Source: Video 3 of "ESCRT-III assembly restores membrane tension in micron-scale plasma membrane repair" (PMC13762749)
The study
The authors wound the epidermis of living young adult C. elegans with a UV laser, a glass needle or ultrasound, and study what the ESCRT-III membrane-remodelling machinery does at plasma membrane wounds. The epidermis filmed (hyp7) is one large cell with many nuclei (a syncytium).

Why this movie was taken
It is part of the basic description of how one ESCRT-III protein behaves after different kinds of wound; here the wound was made by hand with a pulled glass needle. Green is VPS-32::GFP (VPS-32 is the worm version of CHMP4B), made from a single-copy transgene under its own promoter in otherwise normal animals. There is no membrane marker, and the wound is not marked in the frames shown. Single panel, spinning-disk confocal, one frame per minute, 60 frames. The clock gives time after wounding (HH:mm:ss), from 00:05:00 to 01:04:00, so the wounding itself is not shown. Scale bar 10 µm.

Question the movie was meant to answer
Does the distribution of VPS-32::GFP change in the epidermis after a needle wound, and if so where and when?

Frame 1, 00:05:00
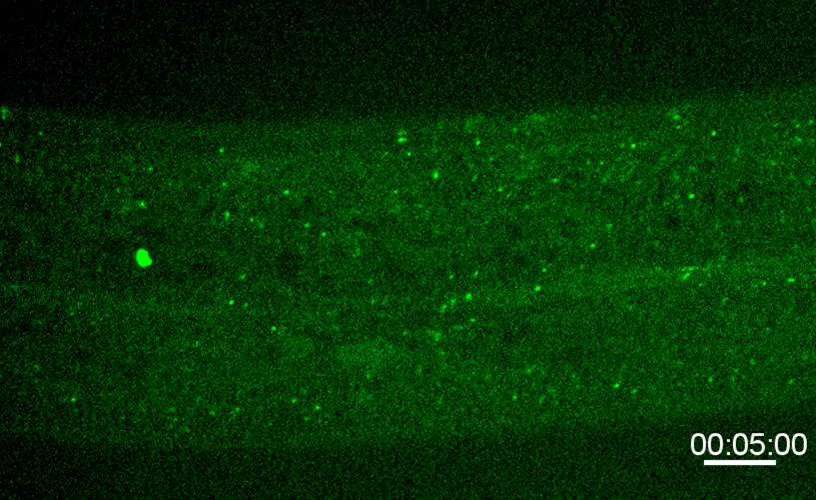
The hyp7 epidermis is a thin syncytium beneath the cuticle, with one continuous plasma membrane around a shared cytoplasm, so a needle puncture opens the whole cell to calcium influx and leakage unless it is sealed. VPS-32, the worm CHMP4B, is a core ESCRT-III subunit. In other systems it waits in the cytosol as an inactive monomer, then polymerises on membranes into filaments that, with the ATPase VPS-4, constrict and cut membrane necks. That activity forms intraluminal vesicles at endosomes and, in wounded cultured cells, can shed damaged plasma membrane. The experiment asks whether VPS-32 leaves its resting pools to assemble at a needle wound.

Five minutes after wounding, most VPS-32::GFP is still dispersed, giving a dim haze across the epidermis that fits a large soluble pool. Scattered submicron puncta are probably endosomes or multivesicular bodies carrying assembled ESCRT-III, though no endosomal marker confirms this. One much brighter body, about 2 µm across, stands apart; it could be VPS-32 gathered at damage, an enlarged endosome, an aggregate or autofluorescent material. No ring or dense cluster yet identifies the wound, and with no pre-wound frame, I cannot tell whether any of these puncta are already a response.

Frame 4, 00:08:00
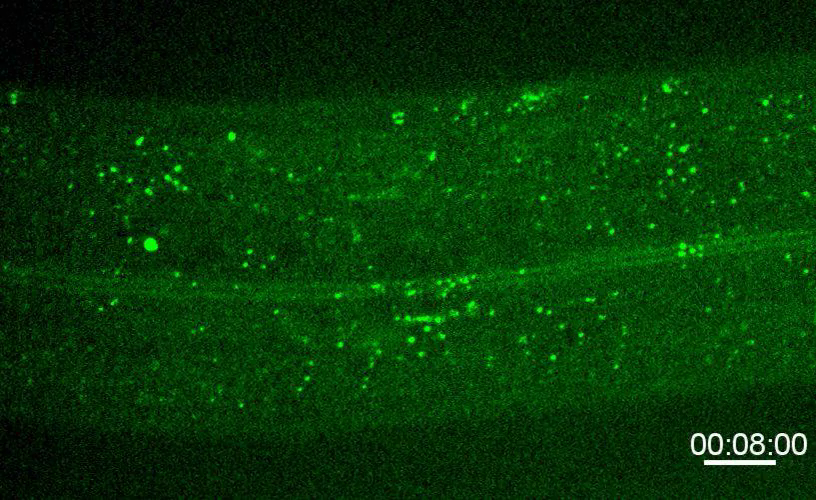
VPS-32 now appears to be concentrating into discrete assemblies, consistent with soluble ESCRT-III subunits polymerising on membranes after injury. From 5 to 8 minutes, puncta become steadily brighter and more numerous across the epidermis, including near the body margin and around the large bright body. The steepest gain is local: from 6 minutes VPS-32 forms two short, roughly parallel rows, one along the longitudinal band (probably the lateral seam region) and one just beside it. By 8 minutes the area of these rows holds about twice the punctate signal of epidermis farther away, and a faint streak lies across from them. Many assemblies arise where weaker signal already lay, which suggests growth on existing endosomes or membrane patches more than long-range transport.

Calcium entry is a plausible trigger, since needle wounds raise epidermal calcium for at least an hour in other work [PMC7855202], but it is not measured here. The band also sharpens as the worm shifts, so focus could account for part of the general gain, less easily for the local excess. The large body loses about a third of its signal, so it is not recruiting VPS-32. No ring has formed and the puncture is unmarked, so the rows are only a first hint of where the damage lies.

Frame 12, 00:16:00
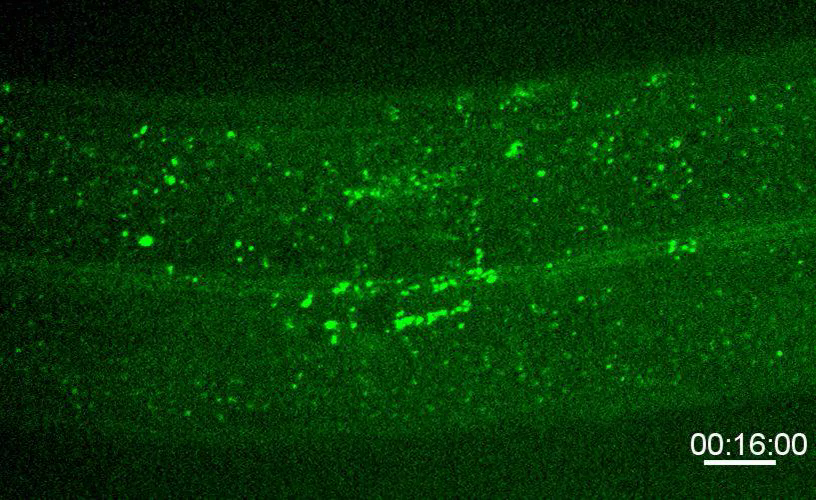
VPS-32 is now concentrating in one region of the epidermis, the best candidate so far for the damaged area. The assemblies beside the seam band grow and merge into rows of bright patches, with most of their gain made by about 11 to 13 minutes and then held. Curved, elongated structures appear nearby at about 10 minutes, then shorten into compact bodies by 15 to 16. A transverse file of puncta emerges at about 13 minutes and the faint longitudinal streak across from the band strengthens, so together they partly frame an area roughly 15 µm across.

The gain in the file and streak is unlikely to be focus alone, because it continues while the seam lines blur at 15 to 16 minutes. The rows suggest ESCRT-III polymerising along torn or folded plasma membrane, though clustered endosomes or membrane tubules would look similar. The large body still shows no recruitment. Elsewhere the general rise has turned: puncta on both sides of the band peak at about 11 to 12 minutes and then thin out, through focus or loss of VPS-32, so the response is becoming local.

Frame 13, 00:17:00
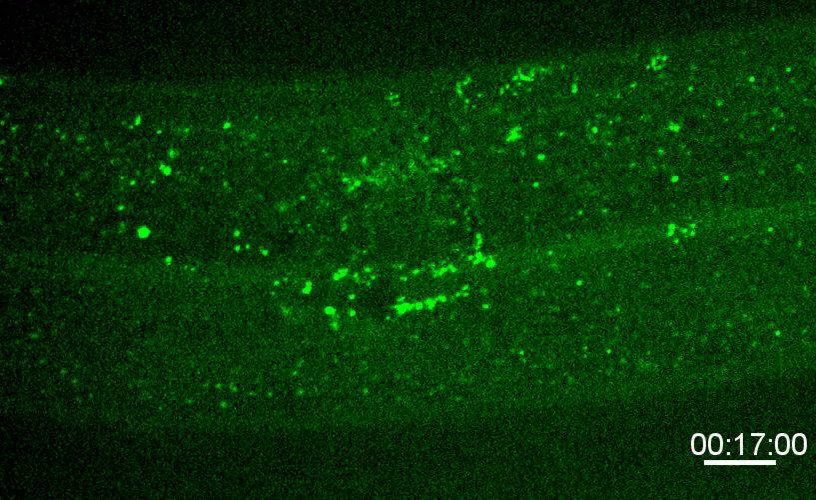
VPS-32 largely holds its pattern over this minute. The rows beside the seam band, the file of puncta running across from them and the opposite streak all move together as the worm shifts about 2 µm, keeping their spacing. The framed area is therefore not measurably closing, and the assemblies behave as if anchored to a fixed structure, such as damaged membrane or tethered endosomes, and not as freely moving vesicles.

Within the row just beyond the seam band, neighbouring patches look slightly more continuous, which could reflect further ESCRT-III assembly but is close to frame-to-frame variation. Near the body margin, clusters sharpen into small arcs and groups of puncta, while the opposite streak becomes more diffuse. A slight roll of the worm through the focal plane could explain both, so I would not read them as recruitment and disassembly. The large bright body remains unchanged.

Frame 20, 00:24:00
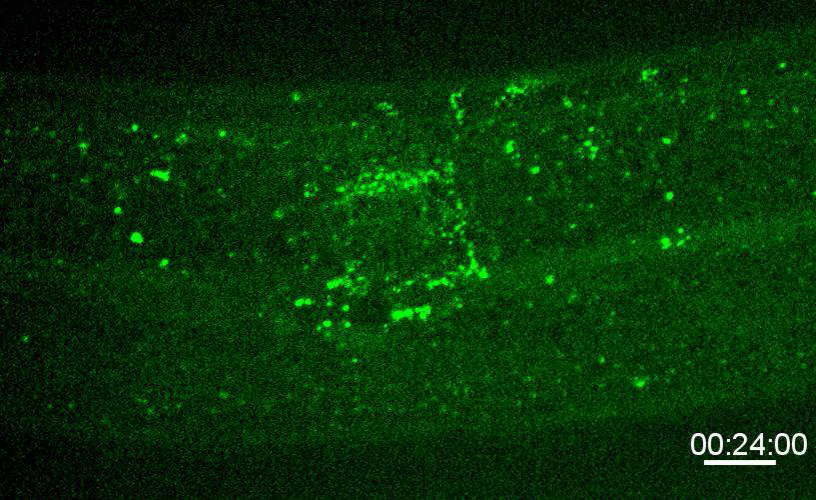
VPS-32 is still accumulating along the edge of the candidate wound area, so ESCRT-III assembly continues more than 20 minutes after the puncture. The streak opposite the seam band changes from a diffuse haze into a dense belt of puncta, mostly from 19 minutes onward. The transverse file, at first mainly a short spur at the seam corner, extends through short oblique segments and by 23 to 24 minutes nearly joins that belt. VPS-32 now frames three sides, while the interior remains comparatively poor in puncta. The streak's earlier blurring was therefore not lasting disassembly.

Just outside the belt's free end, VPS-32 also forms a hollow loop about 1.5 µm across, from about 18 to 19 minutes, which stays open in every frame to 24. It probably coats the rim of a swollen endosome or an infolding, because puncta aligned by chance would not hold a circle this long.

The row beyond the seam band shortens by about half to a compact bar, mainly by losing its distal puncta, perhaps through local disassembly or membrane removal. The frame does not clearly narrow, so VPS-32 may be marking damaged or folded membrane without closing a gap. Many small puncta elsewhere fade; focus or bleaching alone would not readily explain the simultaneous local gain.

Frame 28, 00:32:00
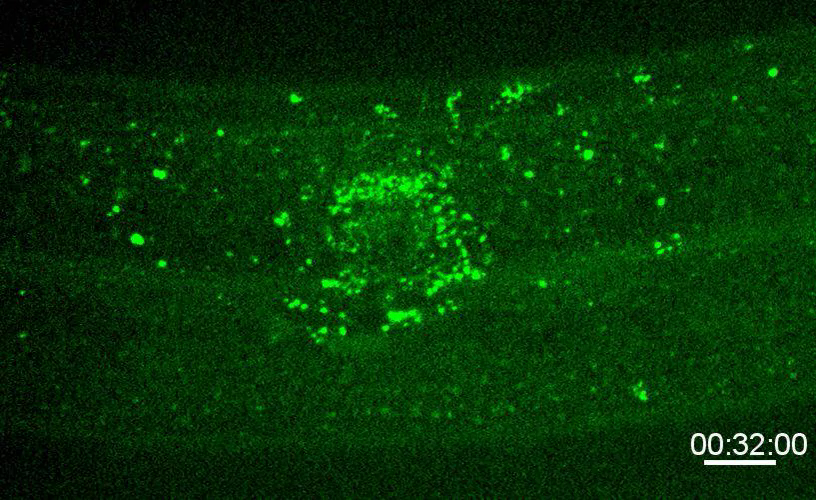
VPS-32 is now gathering around the candidate wound on nearly all sides, turning the three-sided frame into a broad, discontinuous ring. The belt opposite the seam band thickens, and by 27 to 28 minutes its free end bends toward the seam. Scattered puncta then extend this bend along the previously open fourth side. The transverse file widens from a single line to several puncta across, partly through short oblique segments that appear from about 25 to 28 minutes. Such a pattern suggests ESCRT-III assembling on many separate membranes around the damage, perhaps endosomes, tubules or plasma membrane folds, because the puncta stay distinct and form no continuous cable.

Weaker signal and fine puncta also increase inside the ring, so VPS-32 may be starting to occupy the interior, although slight defocus could add haze. The outer edge barely moves, and growth is mostly by thickening, which argues against simple contraction. The compact bar beyond the seam band persists, and the large bright body still shows no recruitment.

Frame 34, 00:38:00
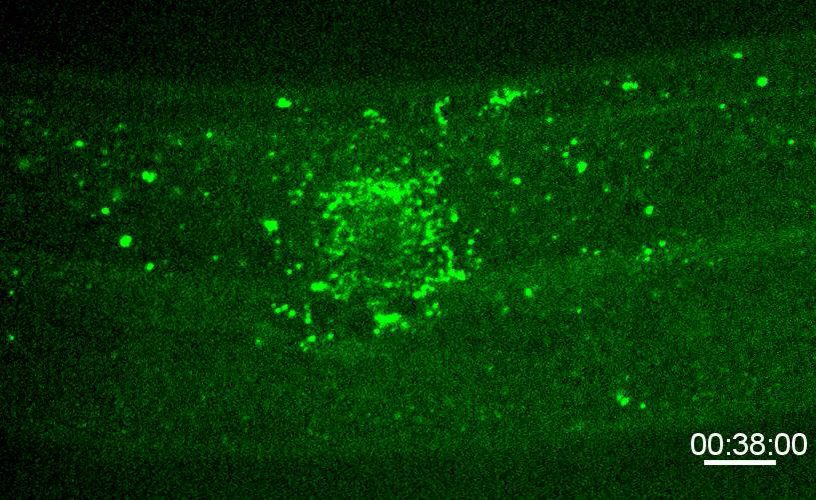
VPS-32 is now spreading from the ring into the interior of the candidate wound. From about 35 minutes, fine puncta and short curved segments fill inward from the fourth side and the transverse file, leaving a central area about half the ring's width that is relatively poor in puncta. Even there the diffuse signal now exceeds that of distant epidermis by about a third, so the centre is not simply empty of cytoplasm. On the seam-facing side, a faint thread of puncta partly bridges the two bright patches. The outer boundary stays about 15 µm across, so VPS-32 is still being added within a nearly fixed area. Because distant puncta keep their sharpness, defocus alone is unlikely to explain the filling.

More assemblies resolve as hollow loops roughly 2 µm across: from about 34 to 36 minutes at the fourth side and at the far corner, where the file meets the belt. The older loop outside the belt is still open. VPS-32 probably coats the rims of swollen endosomes or plasma membrane infoldings. The compact bar and the clusters near the body margin largely persist, which places most of the new assembly at the damaged region.

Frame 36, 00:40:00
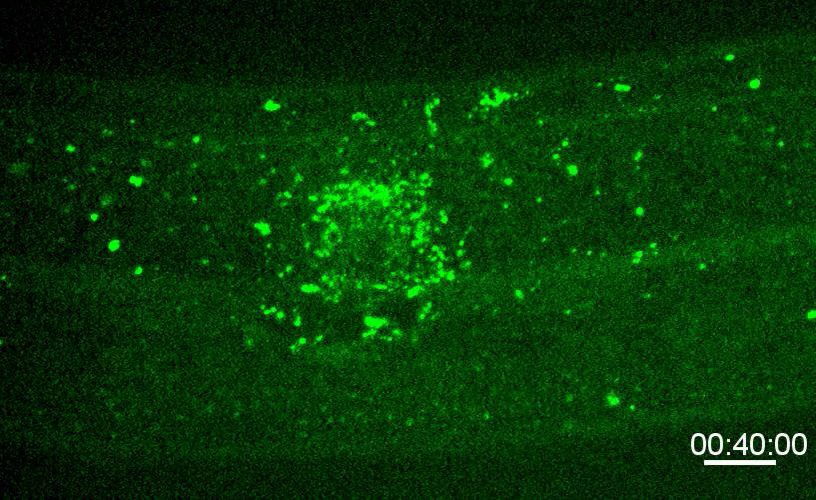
VPS-32 mostly holds its place over these two minutes, with assemblies rearranging locally while the ring stays about 15 µm across. The ring, the compact bar beyond the seam band and the distant puncta all shift together by 1 to 2 µm, so this is movement of the worm and not closure.

The hollow loops at the fourth side, at the far corner and outside the belt all persist through successive frames, which supports VPS-32 coating the rim of real membrane structures, perhaps swollen endosomes or infoldings. On the seam-facing side, a short brighter segment now sits in the thread between the two patches, suggesting modest further assembly there. The line at the seam corner looks more broken into separate puncta.

The interior keeps the VPS-32 it has gained: its diffuse signal and fine puncta neither rise nor fall clearly over two minutes. The inward spread has therefore paused at most, without reversing.

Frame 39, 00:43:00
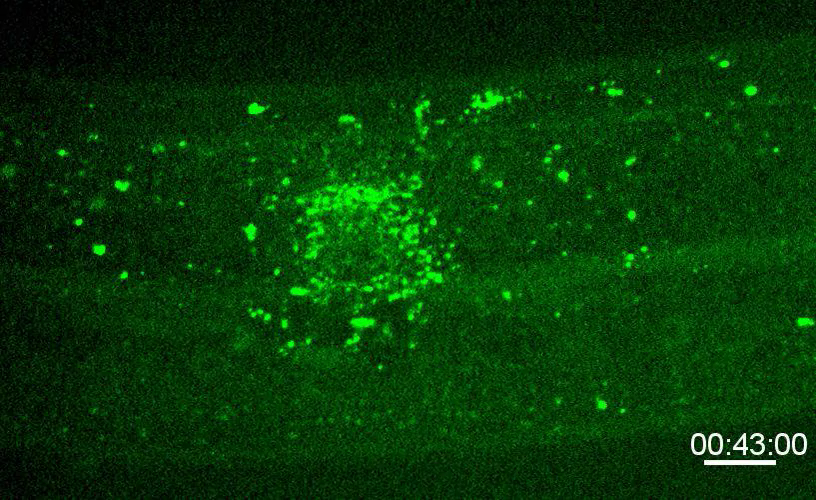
VPS-32 keeps its ring around the candidate wound while the assemblies within it rearrange. The seam-facing side is consolidating: a thin thread with gaps at 40 minutes becomes a more continuous, several-puncta-wide row by 42 to 43, probably through further ESCRT-III assembly on nearby membranes. The belt opposite spreads inward as fine puncta and haze, and the interior's diffuse signal rises slightly, so VPS-32 is again being added on the inner side of the ring.

The hollow loop on the fourth side opens at 41 minutes and becomes a curved row of puncta by 42. The membrane beneath may have collapsed or divided, or VPS-32 may have left part of the rim. The loops outside the belt and at the belt's far end stay open, so this loss concerns one structure and does not weaken the case for coated rims in general.

The ring's outer extent does not clearly shrink, and it moves with distant puncta as the worm shifts. VPS-32 therefore still appears to be remodelling membranes within a fixed damaged zone. Whether the plasma membrane inside is closing cannot be read without a membrane marker.

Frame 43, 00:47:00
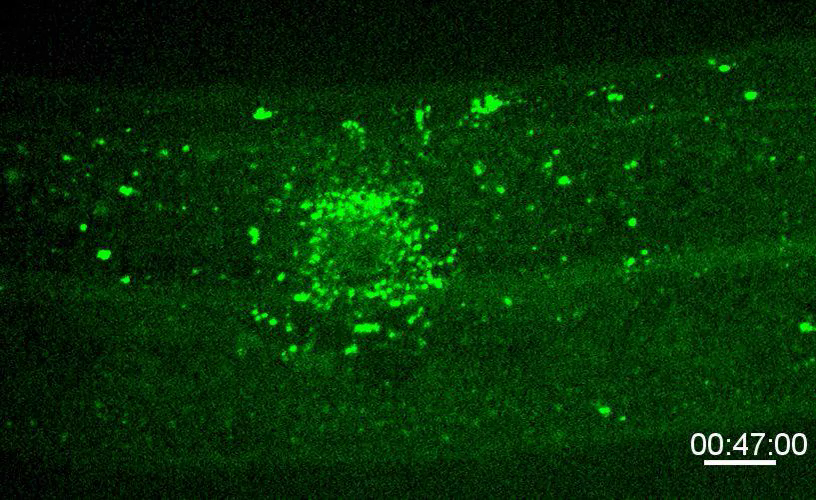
VPS-32 stays assembled around the candidate wound and continues to accumulate on its inner side. The ring's outer edge remains about 15 µm across and shifts with distant puncta by less than 1 µm, with the belt opposite the seam band still the densest part. Haze and fine puncta inside the ring increase slowly, so the VPS-32-poor centre narrows from about 7 to 6 µm. Assembly is thus progressing inward without the outer boundary closing.

Two hollow loops 1.5 to 2 µm wide persist, one at the end of the belt nearest the file and a fainter one just outside the other end. Their persistence favours VPS-32 on the rims of lasting vesicles or infoldings; enlarged endosomes and plasma membrane invaginations are both possible.

The seam-facing row thickens partway along by 45 to 46 minutes, then looks more punctate with a gap by 47, so its consolidation was not lasting. Subunit turnover or slight refocusing could explain this. Just beyond the compact bar, a small patch begins to lose its diffuse VPS-32 from about 44 to 45 minutes, perhaps where a vacuole, nucleus or underlying tissue displaces the cytoplasm.

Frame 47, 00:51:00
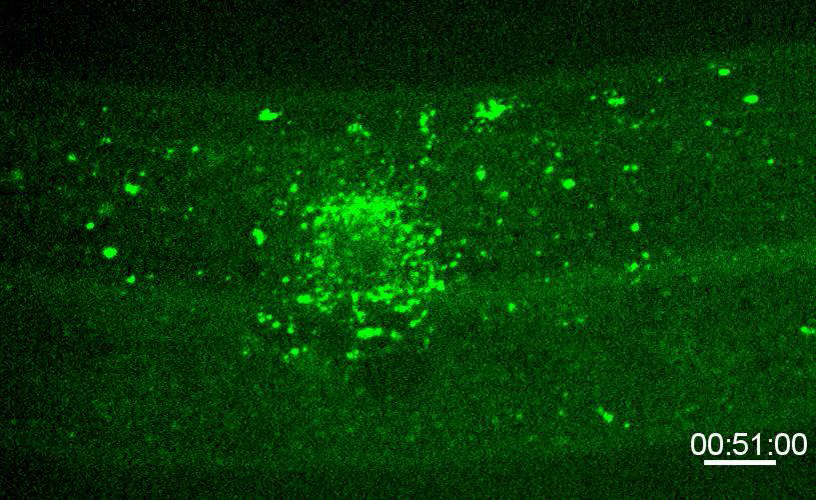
VPS-32 stays concentrated in the same roughly 15 µm ring 51 minutes after the puncture, so ESCRT-III activity at the candidate wound is long-lasting. On the seam-facing side, a single punctum lengthens from about 49 minutes into a short strand reaching outward toward the compact bar, and it persists to 51. VPS-32 may be polymerising along a membrane tubule or fold there, or a few labelled endosomes may have lined up.

The belt becomes more diffuse along its inner edge and the haze inside the ring continues its gradual rise, leaving a VPS-32-poor centre about 5 µm wide. Soluble VPS-32 or assemblies too small to resolve are probably collecting there; defocus is a weak explanation, because distant puncta stay equally sharp.

Beyond the compact bar, the patch that excludes VPS-32 widens to nearly 7 µm and deepens. A swelling vacuole or fluid pocket could displace the cytoplasm, but a nucleus or underlying tissue shifting into the focal plane would look similar.

The loop at the end of the belt blurs at 49 minutes and is open again at 50 and 51, so it is probably a stable vesicle or infolding. Distant puncta mostly keep their pattern as the worm shifts about 1 µm.

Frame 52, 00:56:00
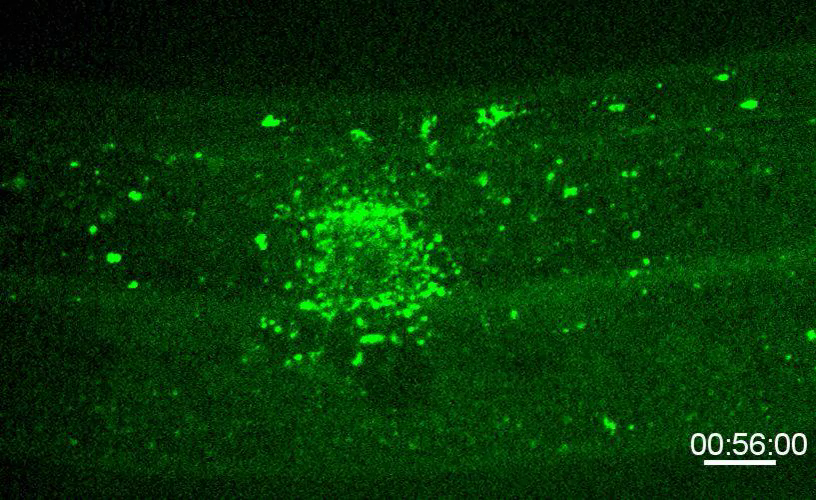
VPS-32 holds its roughly 15 µm ring at 56 minutes, so the candidate wound looks like a zone of sustained membrane remodelling. The haze inside the ring stays and fine puncta become more distinct within it, around a centre about 4 to 5 µm wide that remains poorer in VPS-32. This could be assembly on small endosomes or membrane fragments. The inward spread has now slowed, since the centre narrows little.

The strand reaching toward the compact bar breaks up and partly re-forms, and by 56 minutes mainly a single punctum remains. It is therefore better read as a changing line of labelled membranes than as a stable tubule. At the belt's end, a short curved segment pointing inward appears by 55 minutes and is still there at 56, possibly new local polymerisation.

The patch beyond the bar that excludes VPS-32 is still enlarging, to about 7.5 µm, with its diffuse signal about a quarter below its surroundings. No punctate rim forms around it, so it does not look like a second site of recruitment.

The two hollow loops flanking the belt remain in place, consistent with VPS-32 around persistent vesicles or infoldings. The compact bar and distant clusters largely persist, shifting with the ring by about 1 µm as the worm moves.

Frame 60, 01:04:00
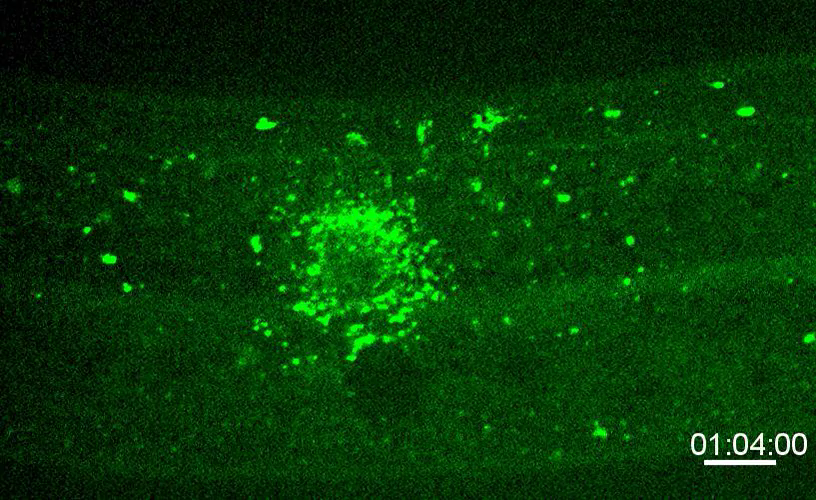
VPS-32 remains concentrated around the candidate wound more than an hour after the puncture, and its signal there is still rising slightly, so the ESCRT-III response has not dispersed. The ring stays about 15 µm across, with its densest part in the belt. Inside it, puncta and haze both increase a little, while the VPS-32-poor centre holds at just under 5 µm. The zone therefore neither contracts at its outer edge nor fills completely; whether the membrane within it has sealed is not reported.

The clearest remodelling is at the compact bar: from about 58 to 59 minutes it bends toward a neighbouring punctum, and the two form an angled strand that persists to 64. Polymerisation between adjacent membranes, or their clustering or fusion, could do this. The seam-facing row also gathers into coarser patches. The loop outside the belt is distinct at 59 to 61 minutes and still traceable at 64, while the one at the belt's other end loses its outline.

The patch beyond the bar that excludes diffuse VPS-32 reaches about 8 µm and then changes little. Having grown over some 20 minutes, it is probably a swelling vacuole, thinning cytoplasm or tissue moving into focus more than a stationary nucleus. Overall, VPS-32 shows sustained local assembly in separate puncta and patches.

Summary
The hyp7 epidermis is a syncytium, so a single puncture threatens its whole shared cytoplasm. VPS-32 belongs to ESCRT-III, which in other systems polymerises from soluble subunits on membranes and, with VPS-4, cuts membrane necks. At 5 minutes, VPS-32 was mostly dispersed, with scattered puncta. Two responses followed. Puncta increased across the epidermis, peaked at about 11–12 minutes and had thinned by 20. Locally, VPS-32 formed short rows beside the seam from 6–8 minutes, largely complete by 13, then a file and an opposite streak. These became three sides of a frame by 24 minutes and a broad, discontinuous ring by about 32. The ring's signal kept rising to 64 minutes, to more than twice its 16-minute level, while its outer edge stayed about 15–20 µm across. VPS-32 also built up inside, narrowing the VPS-32-poor centre from about 7 µm at 40 minutes to under 5 µm by 55. The assemblies stayed separate and never formed a continuous cable. VPS-32 therefore appears to act on many membranes in a lasting damaged zone that fills inward without contracting noticeably at its edge.

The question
Yes, the distribution changes: VPS-32 moves from mostly diffuse to densely clustered in one region, probably around the needle wound. The frames at 5, 8, 17 and 38 minutes show this build-up, and those at 47 and 64 show that it persists. Local rows are recognisable by 6–8 minutes and a ring by about 32. The movie answers clearly that VPS-32 redistributes locally, but only partly that this happens at the wound, because the puncture is unmarked and no membrane is labelled. In a companion needle wound with a membrane marker, VPS-32 puncta do surround a gap in that marker, which supports the reading. This movie has no pre-wound frame and misses the first five minutes, so the true onset is unknown. Neither sealing nor closure of the membrane was measured, so a role in repair is not shown.

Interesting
1. VPS-32 first assembles in rows along the seam and across it, before the ring fills in. A row also forms beside the seam within two minutes of a large laser wound in the same study. The rows may follow folded membrane, or cytoskeleton and attachment structures that position endosomes. The pattern is clear; its cause is a guess. Co-imaging a membrane marker, actin, microtubules and hemidesmosomes would test this.

2. VPS-32 puncta rise transiently far from the ring, and bright clusters persist near the body margin. A widespread early rise also occurs after the large laser wound, so focus is unlikely to be the whole cause. A calcium signal spreading through the syncytium could drive it; needle wounds do raise epidermal calcium [PMC7855202]. I am fairly sure of the rise and unsure of its cause. Unwounded controls, z-stacks and calcium imaging would help.

3. VPS-32 forms hollow loops about 1.5–2 µm wide beside the belt. One holds its place from about 19 minutes to the end, another from about 36 minutes to near the end, while a third on the fourth side lasts only some six minutes. They could be coated rims of swollen endosomes or infoldings. I am fairly confident that the long-lived loop is a real structure and unsure which. Endosomal markers, an extracellular dye and correlative electron microscopy could distinguish these.

4. A round patch that excludes diffuse VPS-32 opens beyond the compact bar at about 44–45 minutes and reaches about 8 µm. It could be a swelling vacuole, thinned cytoplasm, or a nucleus or deeper tissue entering focus. Its growth is clear and its identity is not; nuclear, membrane and fluid-phase markers with z-stacks would tell.

